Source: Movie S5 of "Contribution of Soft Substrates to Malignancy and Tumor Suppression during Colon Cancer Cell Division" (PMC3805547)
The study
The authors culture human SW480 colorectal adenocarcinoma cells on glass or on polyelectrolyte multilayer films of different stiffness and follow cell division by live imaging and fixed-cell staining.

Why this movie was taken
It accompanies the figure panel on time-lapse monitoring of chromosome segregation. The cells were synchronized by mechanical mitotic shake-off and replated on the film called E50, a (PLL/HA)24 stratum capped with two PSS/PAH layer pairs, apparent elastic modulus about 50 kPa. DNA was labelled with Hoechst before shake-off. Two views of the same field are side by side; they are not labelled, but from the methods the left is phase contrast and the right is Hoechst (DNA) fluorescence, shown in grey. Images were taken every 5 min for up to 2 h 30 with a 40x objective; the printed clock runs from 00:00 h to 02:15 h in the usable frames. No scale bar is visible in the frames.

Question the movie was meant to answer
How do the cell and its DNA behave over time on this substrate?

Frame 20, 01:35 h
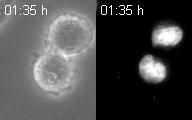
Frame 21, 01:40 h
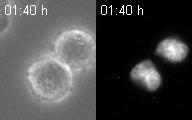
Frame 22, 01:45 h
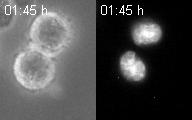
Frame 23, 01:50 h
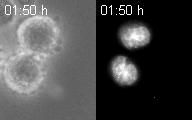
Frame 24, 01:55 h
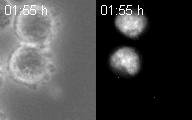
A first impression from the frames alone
The nuclear concavity switches between facing the sister and facing away within five minutes, which rolling around the pair's axis cannot explain with a single notch. Seen: the notch faces the sister at 01:35, the hollow faces outward at 01:40, the notch faces the sister again at 01:45-01:50, and the hollow faces outward from 01:55 to 02:15. The spacing of the DNA masses hardly changes. Inference from geometry: rolling the joined pair about its long axis would not turn a sister-facing notch into an outward-facing one. Either the nucleus has two or more indentations, or a hole through it (a doughnut-like nucleus) seen from different angles, or it turns inside its own cell. Known: ring-shaped nuclei can form when chromosomes close around spindle or centrosome material, and nuclei can rotate in cells. The outward hollow would lie on the former spindle-pole side.

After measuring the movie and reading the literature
Notched daughter nucleus swaps its facing side
After one cancer cell divided, the dent in one of its two daughter nuclei appeared to point toward its sister, then away, then back and away again, probably because that loosely held nucleus or its cell turned in depth while being filmed as a flat picture.

What cannot be settled comes first: this is one nucleus of one pair, filmed in one plane every five minutes. Its orientation in depth was never measured, and the tests that would decide (z-stacks, a centrosome marker) cannot be run here.

The observation holds. The dent in the lower daughter nucleus lies within 11 degrees of the sister direction from 01:10 to 01:35, at 179 degrees at 01:40, at 0 degrees at 01:45-01:50, and on the outward side from 01:55. That is three changes of side in 1 of 2 daughters. Dents are 1.5-2.1 px in frames 20-23 against mostly 0.3-0.8 px in the sister. Frames 24-25 are shallower and 26 is ambiguous. In noisier Movie S6, dents near 1 px scatter in angle, so only the deeper ones should be trusted.

The inference is half right. Rolling about the pair's axis cannot reverse a notch centred on that axis. Yet two dents or a hole are not required: in a simulated widefield image, one fixed cleft pitched from 60 to 120 degrees reverses its facing with dents of 1.2-1.6 px. This shows it could happen, not that it did.

The sister is an internal control. At two of three flips it hardly changes (r 0.959, 0.965), while the notched nucleus switches and regains its earlier form (0.975 between 01:35 and 01:45). This speaks against a half-turn of the pair and against rebuilding. Edge sharpness is equal at 01:40 and 01:45, so focus alone is unlikely. The pair axis turns -22 and +23 degrees at these flips.

Against this reading: at the third flip an in-plane half-turn fits better (0.942) than a pitch-like mirror (0.904), the sister fits slightly better mirrored, and nuclear spacing steps by 3 px. Large shifts at 24-25 and 26-27 bring no flip. Transform fits overlap with those of unflipped pairs. I therefore put a change in depth orientation of this nucleus or its cell at about 60%, without choosing between them.

A hole is not supported in frames 20-27 (minima below 8%, against 42% in a ring-like nucleus in S2), though frame 28 reaches 14%.

No secure flip appears in 5 other movies, of which only S6 is a fair test; both its nuclei are dented without reversing at 01:00-01:30.

The paper prints the notch once, in Figure 3B, and discusses lagging chromosomes only. Bent and lobulated post-mitotic nuclei are known. Only the apparent switching is left as new, and it is probably a matter of viewing direction.

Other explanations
Two fixed dents: not separated from one cleft, and counted inside the 60%. A simultaneous far-side dip at f20-23 is only about 0.3-0.7 px, within noise.
Whole-pair roll, about 10%: pure roll of one axis-centred notch cannot reverse it (geometry; in the model, roll of a cleft 30 degrees off axis only moved it between -2 and 33 degrees). With two dents it could. The sister argues against a half-turn at 2 of 3 flips, but not the third. A smaller roll of a smooth sister might go unseen.
Focus alone, about 10%: edge sharpness falls at 20-21 (0.271 to 0.224) but is 0.224 at 22 too, when the notch is back; in the model, focus shifts gave dents of at most 0.5 px, at one cleft angle only. Sharpness is a crude proxy.
Refolding or inflation, about 15%: the notch shallows from 01:20 to 01:35 (3.4 to 1.5 px) and the outward form stays at the end, which fit; return of the earlier form within 10 min does not.
Through-hole, about 5%: interior minimum 0.6-7.8% in f20-27 and 14% at f28, against 42% in the ring-like nucleus of S2 f14 and 18% in the S5 f11 chromosome ring. The f28 value goes partly toward a hole or deep fold; an edge-on hole is not excluded.
End-for-end swap of the pair: the notched nucleus stays the lower one, so rejected.

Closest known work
Nearest opened: PMC12669695 (passages). Aurora A loss makes NuMA build up at poles, segregated chromosomes bend around them and nuclear shape defects follow. Same: a concave daughter nucleus set up at mitotic exit. Different: pole-related, perturbed cells; no reversal of facing in the passages read.
PMC4350100 (opened, passages): YB-1 knockdown gives lobulated G1 nuclei through misplaced microtubules at telophase. Same: post-mitotic lobulation. Different: knockdown; no orientation tracking in the passages read.
PMC3805547 (opened): the source; one notched panel, no facing change.
PMC10308086 (not opened): nuclear shapes accumulate from post-mitotic deformations, from the search opening only.
What is left as new: only the apparent back-and-forth facing of the dent in one nucleus. Interphase nuclear rotation and doughnut nuclei after farnesylation inhibitors are leads from memory; searches 27, 33 and 34 did not return those papers. Seven searches in all (26-28, 33-36), so absence is weak evidence.

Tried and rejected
Repeated frames in 20-28: none. Threshold choice: side stable except f26. Coarse transform matching was indecisive and f24 was spoiled by the clock; repeated with bright text pixels masked, f24 sister still less reliable. Image transforms cannot identify the turn: unflipped pairs give wrong-transform fits up to 0.935, and the best one differs between flips. Focus proxy does not track the flips. Hole depth with S2 f14 and S5 f11 as positive cases. Displacement as sole cause: large moves occur without flips. Phase landmarks look alike at 23 and 24 by eye, leaning toward turning inside the cell, but were not measured.

